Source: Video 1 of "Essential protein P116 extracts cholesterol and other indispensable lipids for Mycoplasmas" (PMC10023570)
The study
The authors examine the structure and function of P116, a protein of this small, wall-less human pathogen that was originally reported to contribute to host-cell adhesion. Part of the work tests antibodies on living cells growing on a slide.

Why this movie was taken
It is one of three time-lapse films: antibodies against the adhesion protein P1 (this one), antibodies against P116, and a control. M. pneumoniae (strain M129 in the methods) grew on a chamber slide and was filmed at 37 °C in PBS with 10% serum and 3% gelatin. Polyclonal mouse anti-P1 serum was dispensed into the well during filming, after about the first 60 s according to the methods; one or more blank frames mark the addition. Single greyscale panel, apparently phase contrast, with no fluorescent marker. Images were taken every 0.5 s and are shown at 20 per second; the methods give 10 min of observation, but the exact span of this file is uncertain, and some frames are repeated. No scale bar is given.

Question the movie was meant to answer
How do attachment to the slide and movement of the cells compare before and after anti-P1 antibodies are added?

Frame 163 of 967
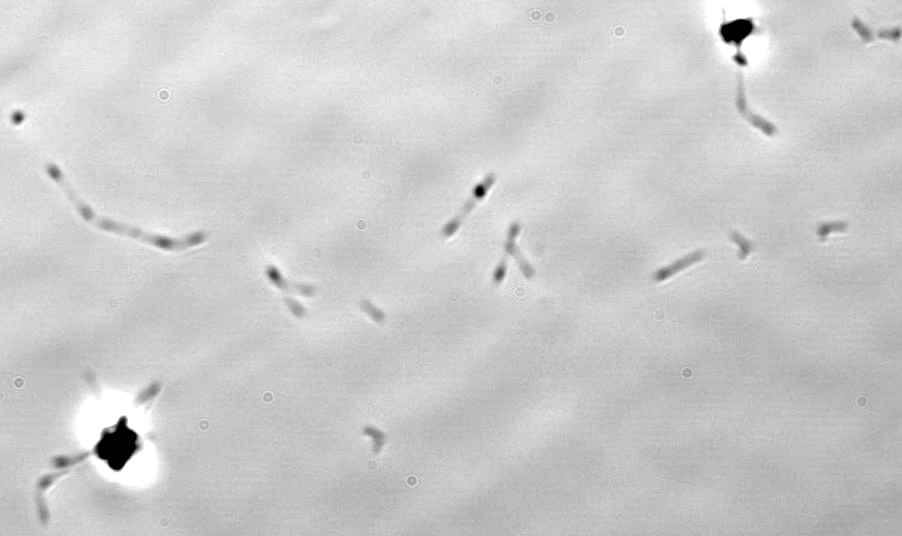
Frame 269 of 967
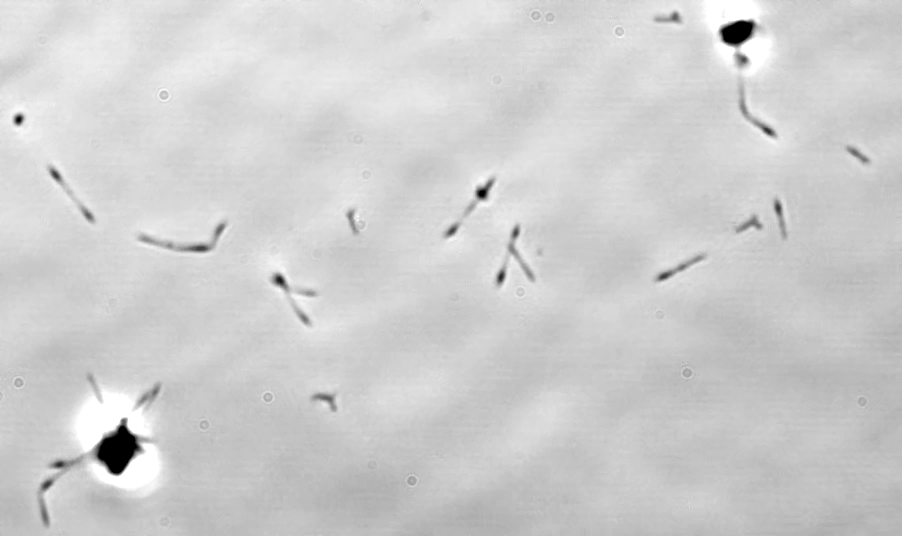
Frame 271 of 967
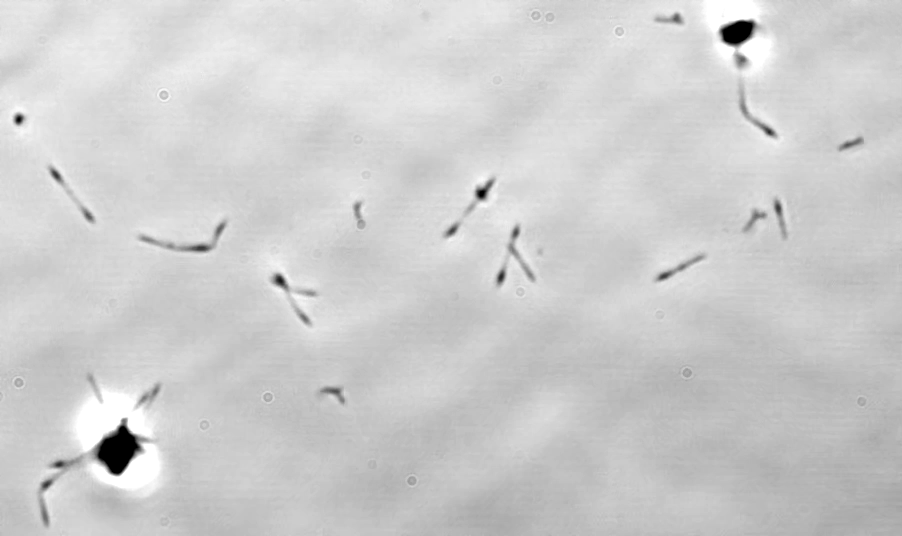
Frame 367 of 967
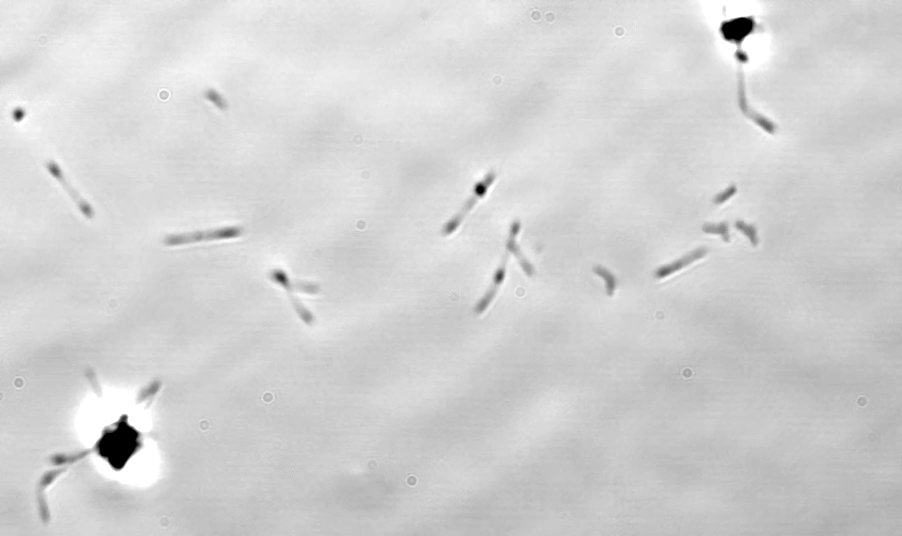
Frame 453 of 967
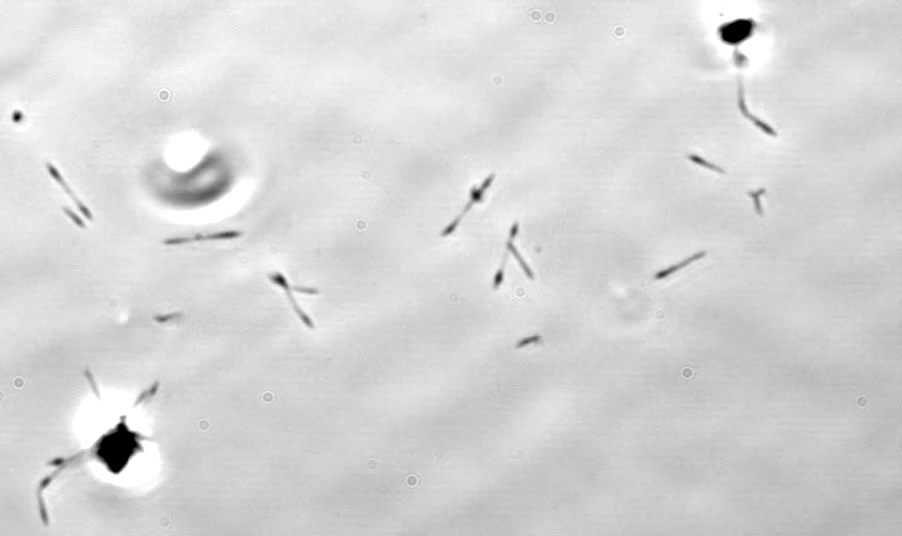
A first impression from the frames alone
An 'anchored' chain segment crawls slowly and steadily, then stops around the time its end cell leaves. After the break, the trailing end of the lower segment advances away from the upper segment by similar small steps in every sheet frame from 195 to about 361, roughly a tenth of the pace of single cells. It is then unchanged at 388 and 416. The bent end cell has separated by frame 333. So this group was not simply anchored: something drove slow translation, perhaps the end cell towing it or several organelles pulling against each other. The stop precedes the first post-serum detachments, so it is either loss of the towing cell or an early antibody effect that the notes did not consider.

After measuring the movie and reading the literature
A broken mycoplasma chain piece recoils, then crawls
In one event, a chain of linked Mycoplasma cells broke, and the freed piece shortened by about a tenth, crawled as a unit at roughly one eighth of single-cell pace, and kept moving for about 20 seconds after its end cell had left before it stopped.

Three tests this reading needs could not be run: labelled organelles, length in constant focus, and the same break without serum. What follows rests on one event.

Mycoplasma pneumoniae pulls itself along by an attachment organelle at one pole, and cells still joined after division can pull against each other. The question was whether a piece of a broken chain truly crawls, what drives it, and why it stops.

The crawl is real. The neighbouring upper segment stays within 0-2 px in x while the lower piece travels about 65 px. Before serum the chain is still. Between frames 187 and 199 the link parts: the tail jumps about 15 px, the front only a few, and the piece shortens from 69.4 to about 62 px. From 199 to 313 tail and front advance at 0.36 and 0.38 px per frame at constant length, with an internal bead. That is roughly one eighth of free-cell pace.

The towing idea is only partly right. The end cell separates at about 313, yet the piece covers another 9.5-14 px. The tail halts at about 349-357 and the front at about 371-391. Speed is lower just after separation, but earlier speed also varied and the tail reads faster again at 341-357. The piece then lengthens, by 4 px at most and about 2 px between sharp frames, so this restretch is tentative.

My reading is release from a tug-of-war: the piece's own front organelle and the end cell pulled, the upper segment held them until the link broke, and the rear later gripped again. Tension, organelle positions and grip are inferred, not seen.

An early anti-P1 effect on the stop remains possible. Free-cell medians fell from 3.9 to 2.5-2.7 px per frame after serum, though they stood near the pre-serum 3.1 when the piece stopped (2.8) and fell clearly only after about 500. Samples are small.

The other films give partial support only. Of four anchored groups that lost a cell, one control rod crept and three did not visibly crawl. One released cell in the anti-P116 film crawled about 14 px and stopped without anti-P1 serum. None shows the whole sequence. The break came 13-22 s after serum, so disturbance by the addition is not ruled out.

The source paper scores only motile, non-motile or detached cells. Motility is already said to drive separation in this species, and single cells stall under load. What I did not find is the measured recoil and the crawl after the end cell left; key early papers were not opened.

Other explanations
1. Towing by the end cell alone (about 8%). For: slower just after detachment; the released cell goes from about 0.2-0.55 to 1-2 px/frame; the control rod stopped near when its end cell left. Against: 9.5-14 px of later travel. As a contributor it is likely.
2. Early anti-P1 effect causes the stop (about 20%). For: the stop is about 100-115 s after serum; anti-P1 slows gliding; free-cell medians fell after serum from 3.93 (200-250, n 20) to 2.66 (250-300, n 31) and 2.48 (300-340, n 16). Against: medians at the stop, 2.83 (340-380, n 10) and 2.82 (380-440, n 22), are near the pre-serum 3.07 (n 58), and the clear fall begins at about 500; a crawler stopped in the anti-P116 film. Samples are too small to exclude it.
3. Elastic recoil only (under 3%): recoil is complete by about 199 and the crawl has constant arc length.
4. Drift or focus (under 2%) for the crawl; focus could explain part of the restretch.
5. Serum addition or antibody caused the break: cannot tell. It came 13-22 s after the blanks, with a small slide beforehand.

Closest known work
Nearest opened: PMC8475190 (passages), which says motility seems to be the primary force facilitating cytokinesis in M. pneumoniae, citing Hasselbring 2006. Same: gliding force separates linked cells. Left as new, as far as I could read: a measured recoil at the break and a crawl that outlasts the end cell's departure, n = 1.
PMC8498583 (passages): stall force 23.7 pN for M129 and drag during gliding. Differs: single cells with optical tweezers.
PMC11984735 (passages): P1 antisera stop half of motile cells in about 4-5 min; P1/MCA4 slows and detaches moving cells, not non-moving ones. Bears on the antibody rival.
PMC4923136 (passages): review; the organelle pulls the rest of the cell, anti-P1 lowers speed with time (citing Seto 2005).
PMC7560827 and PMC4669176: abstract openings only. Hasselbring 2006, Lluch-Senar 2010 and Seto 2005 not opened.

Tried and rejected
Weighted-centroid drift was unusable because passing cells enter the boxes. First control reference boxes correlated poorly (about 0.5) and were redrawn. The control rod's track is uneven (it dips at 161-181) and its box may include part of the end cell. A creep of the X-shaped cell (about 9 px by template) was not upheld by its darkest point (about 2 px in x); not claimed. Free-cell tracking gives small samples and includes nearly still objects; medians are only a scale. No micrometre speeds: no scale bar. The anti-P116 crawler's match failed at 501 and after 921.

